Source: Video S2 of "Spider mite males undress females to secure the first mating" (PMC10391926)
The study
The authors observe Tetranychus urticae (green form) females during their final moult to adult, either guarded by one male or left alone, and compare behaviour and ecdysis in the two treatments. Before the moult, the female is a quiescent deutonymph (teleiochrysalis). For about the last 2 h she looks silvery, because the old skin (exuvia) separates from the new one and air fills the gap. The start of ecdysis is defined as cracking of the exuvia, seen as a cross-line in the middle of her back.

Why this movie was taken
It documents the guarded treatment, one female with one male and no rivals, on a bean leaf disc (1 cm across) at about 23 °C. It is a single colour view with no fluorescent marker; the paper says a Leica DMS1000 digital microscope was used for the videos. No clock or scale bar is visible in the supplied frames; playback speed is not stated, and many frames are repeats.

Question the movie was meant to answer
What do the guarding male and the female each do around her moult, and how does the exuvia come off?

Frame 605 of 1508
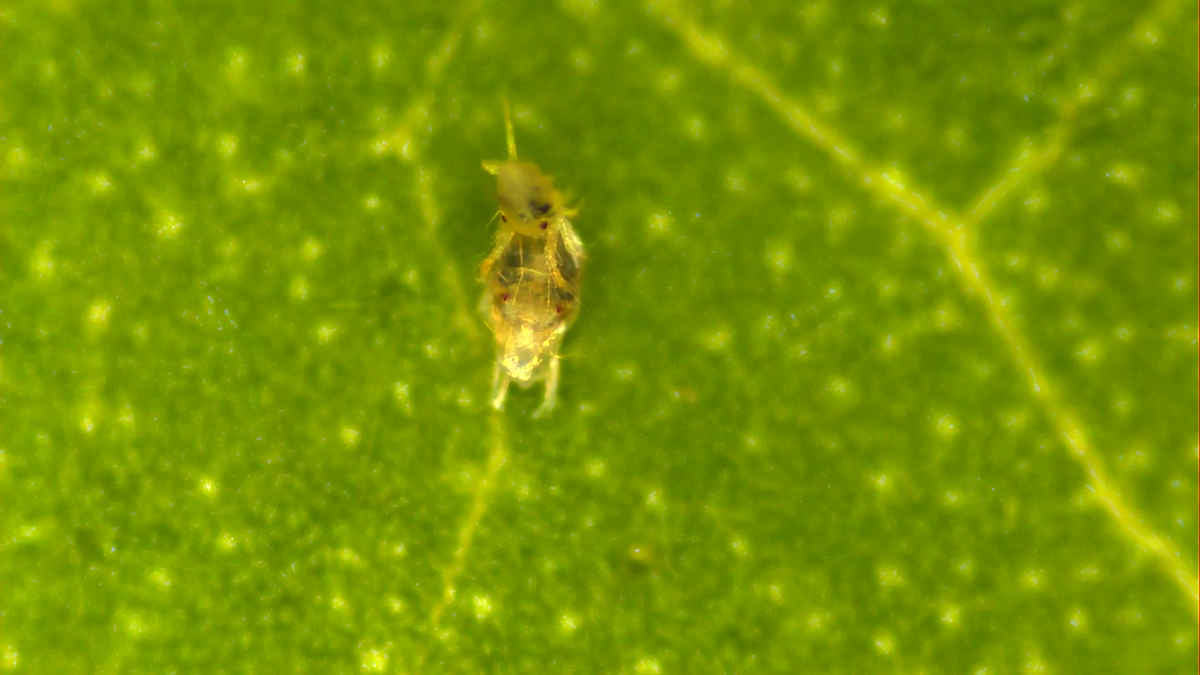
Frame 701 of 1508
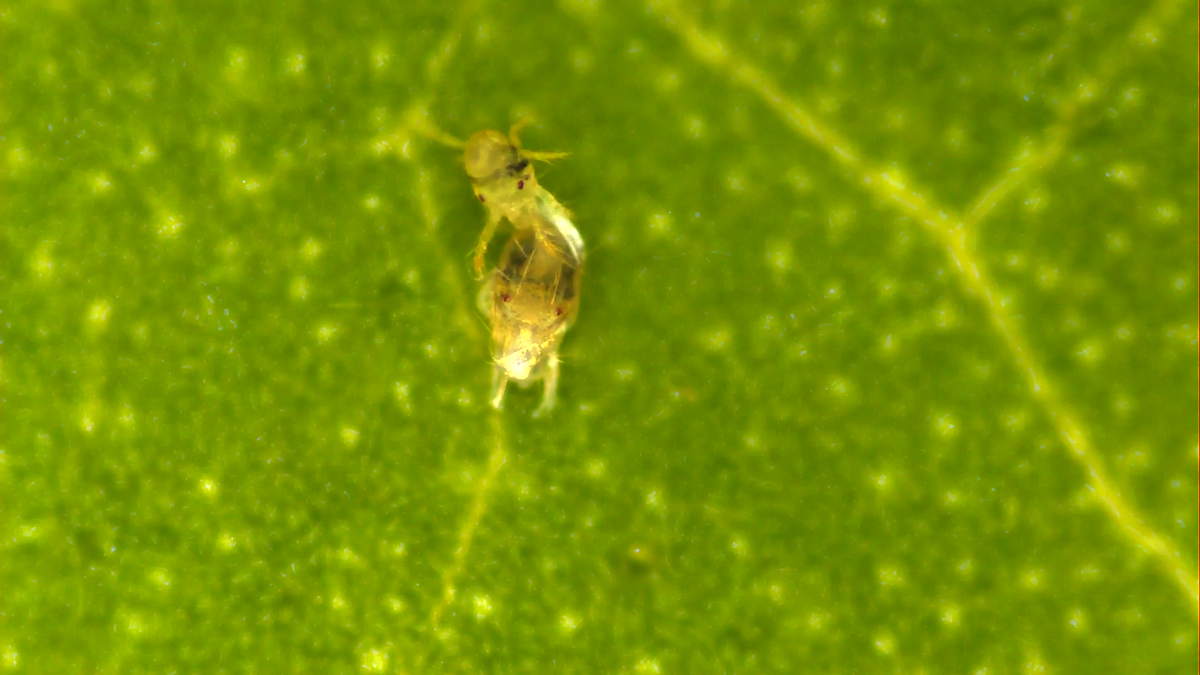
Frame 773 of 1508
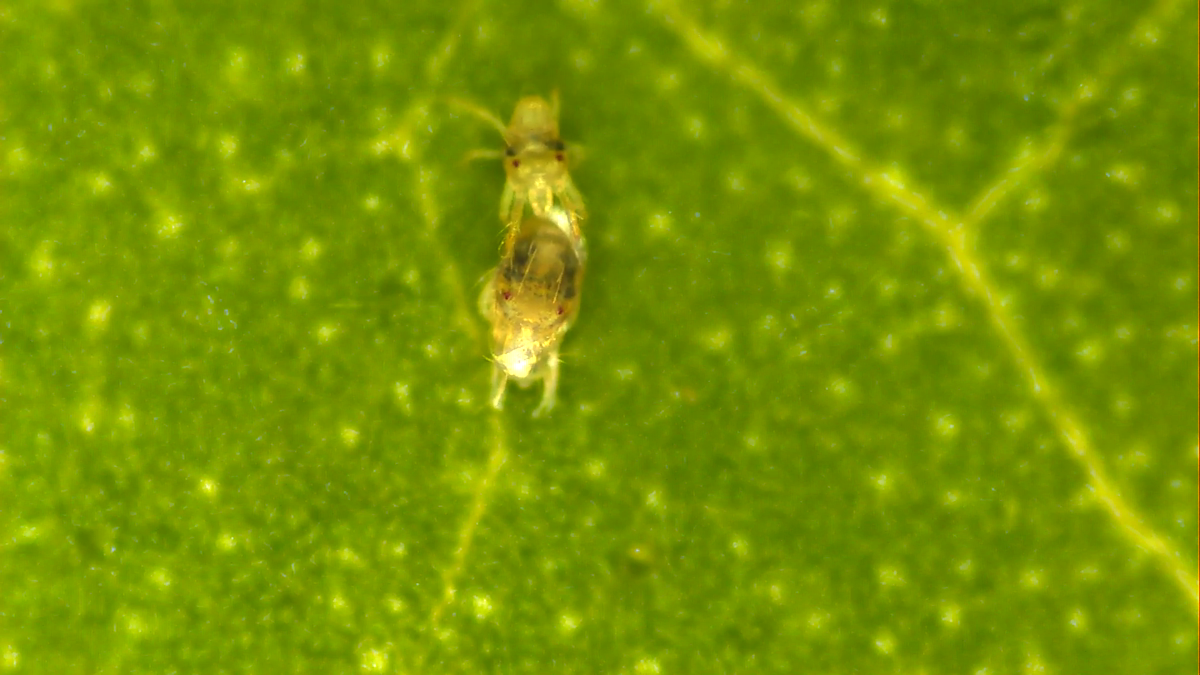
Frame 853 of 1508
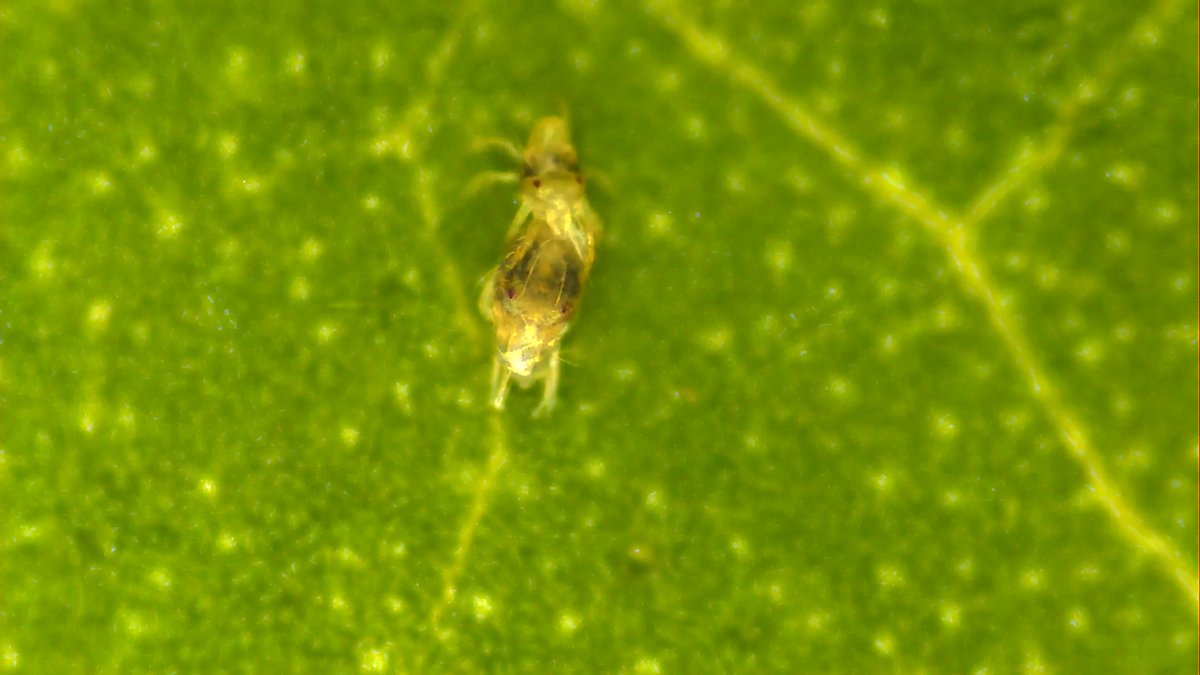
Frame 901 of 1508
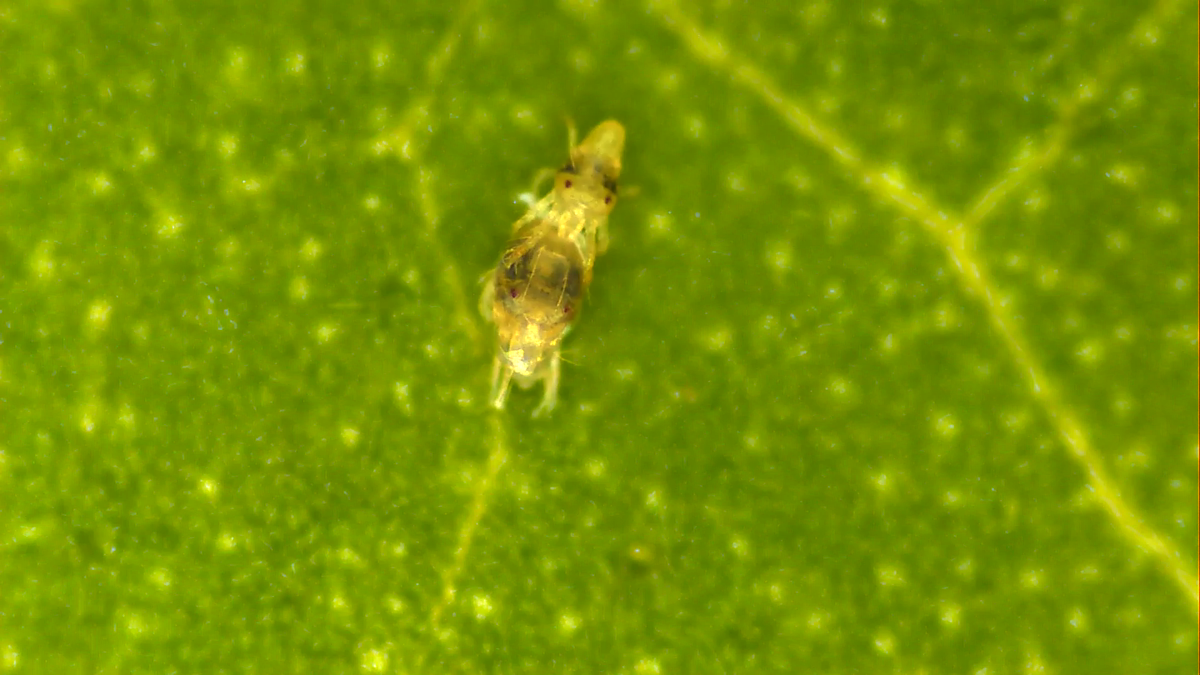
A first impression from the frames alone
The rear exuvia comes off at the male's head as he swings from one flank to the other, and loose skin shows on the flank away from each swing. Seen: a silvery strip on one hind flank widens into a sheet (about 602-701) while the male backs off her tail and leans to the opposite side. The sheet narrows toward his mouthparts while he is on the midline (731-817). When he swings to the first flank (853-937) the strip there disappears and a whitish tag emerges on the other flank. Skin shows opposite his lean both times. Inference: alternating side pulls could tension and peel the skin like a sock, making the male an active stripper rather than a passenger. His grip is never resolved, and uncovering by his own movement explains part of the change.

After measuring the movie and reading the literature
Male mite pulls skin off female's rear
In one close-up film a silvery sheet of old skin stretches between the moulting female's rear and the guarding male's mouthparts, which fits the undressing the paper already reports; whether his sideways turns help to peel it is not settled.

The first reader saw silvery skin on the flank opposite a guarding male's lean, first on one side and then the other, and proposed that alternate side pulls peel the female's last juvenile skin. The tests that would settle this, a side view of the grip and removal of the male, cannot be run on these films.

The skin is real, with a correction. The pale strip at 535-613 looks mostly like the male's own leg; a bright sheet is unmistakable from frame 616. It runs from the female's right flank to the base of his mouthparts and front legs and shrinks on the midline; a strand is left at 856-889. As he turns right, a pale tag appears on the left, clear by 868-871, after the turn began. Skin therefore shows opposite the lean in 2 of 2 turns, in one pair.

Does turning or backing matter? Tracking both eyes, I first took growth at 616-688 for a backward pull. A further test goes against that as a sufficient account: after removing the trend, area follows sideways head position (rho -0.53 over 616-844, circular-shift p 0.014) and not retreat (-0.32, p 0.35; -0.09 within 616-688). Untrended, the two predict area equally at 616-688. The sideways link is weak on the midline stretch (-0.28, p 0.09) and there is no clear lag. The largest area coincides with one sharp left swing at frame 700 and falls again by 706, so this is stretching or exposure, not demonstrated detachment. The tag lies where his head was at 844 and moves 0.41 px per px of his head, which fits uncovering with slight drag.

In the other guarded movie, skin again lies on the flank away from the male, but he does not swing to the other side: alternation in 0 of 1. The order there is unclear, because he leans to the same side both before and after the midline phase with visible folds. In the one unguarded movie the rear silver patch is present in 14 of 14 sampled frames.

The paper already reports the main point: every guarding male observed pulled off the rear half of the exuvia with his pedipalps, and Figure 1 shows shorter ecdysis with a guard. Flank asymmetry and turns are what is left, undescribed there and in the papers found.

My reading: active stripping as published, with backward and sideways components not separable here, and part of the switching due to what his body covers. Many pairs filmed from the side, scored for skin slip around each turn, would decide it.

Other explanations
(a) Alternating side pulls are the peeling mechanism: about 17%. For: sheet or tag on the side away from his lean in 2 of 2 turns of this pair; area tracks head x after detrending (rho -0.53, shift p 0.014); peak at the one sharp left swing; the tag is dragged slightly. In mmc1 an earlier lean to the same side could have displaced the skin. Against: one cycle; within 703-844 the link is weak (-0.28, p 0.09); alternation in 0 of 1 other guarded movie; stretching or exposing a sheet reversibly is not the same as detaching it, since area falls again from 665 to 234 px by 706.
(b) Uncovering only, without pulling: about 8%. For: the tag's site was under his head at 844; the tag moves less than half as far as he does; uncovering would also make area follow head x. Against: the sheet spans the space between the two animals.
(c) The female slides out by herself: about 5%. For: her contractions cannot be excluded from above. Against: the unguarded female keeps the rear skin (1 of 1 movie); the paper says all observed unguarded females start at the front. Playback speeds are unknown, so rates cannot be compared.
(d) Glare or compression alone: excluded for the sheet, which persists over 75 or more sampled frames at three thresholds, but it adds to the noise in area.

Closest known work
PMC10391926 (opened, the source) is the nearest: same animals, active stripping of the rear exuvia by the male's pedipalps. Left over: only the unreported flank asymmetry and turns in one pair.
PMC3742417 (opened by keyword passages): T. urticae males on video around moulting females; no removal of skin in the passages returned.
PMC12968121 (opened by keyword passages): Raoiella indica guarding and mating; cites the source; no skin pulling in the passages returned.
PMC7203586 (opened by keyword passages): Tetranychus mate choice and pheromones; nothing relevant returned.
PMC4660273 (not opened, abstract only): male spiders mate with moulting females, rather than removing skin.

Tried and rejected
My first reading, that the pull is mainly backward, was withdrawn: backing does not predict area after detrending, while head x does. My first claim that mmc1 skin displacement precedes any lean was withdrawn, because an earlier lean to the same side is visible. Body median x as a proxy was replaced by eye tracking; two red-threshold eye finders failed. The tag measurement was redone without a leaf dot. The mmc1 pale-pixel count read 0 at 3025-3361 while thin folds are visible by eye, so it is not used. Upper end of sheet against eye y (rho 0.82) vanished within 616-697 after detrending (-0.04). No clear lag. The literature searches found no account of side-to-side peeling.

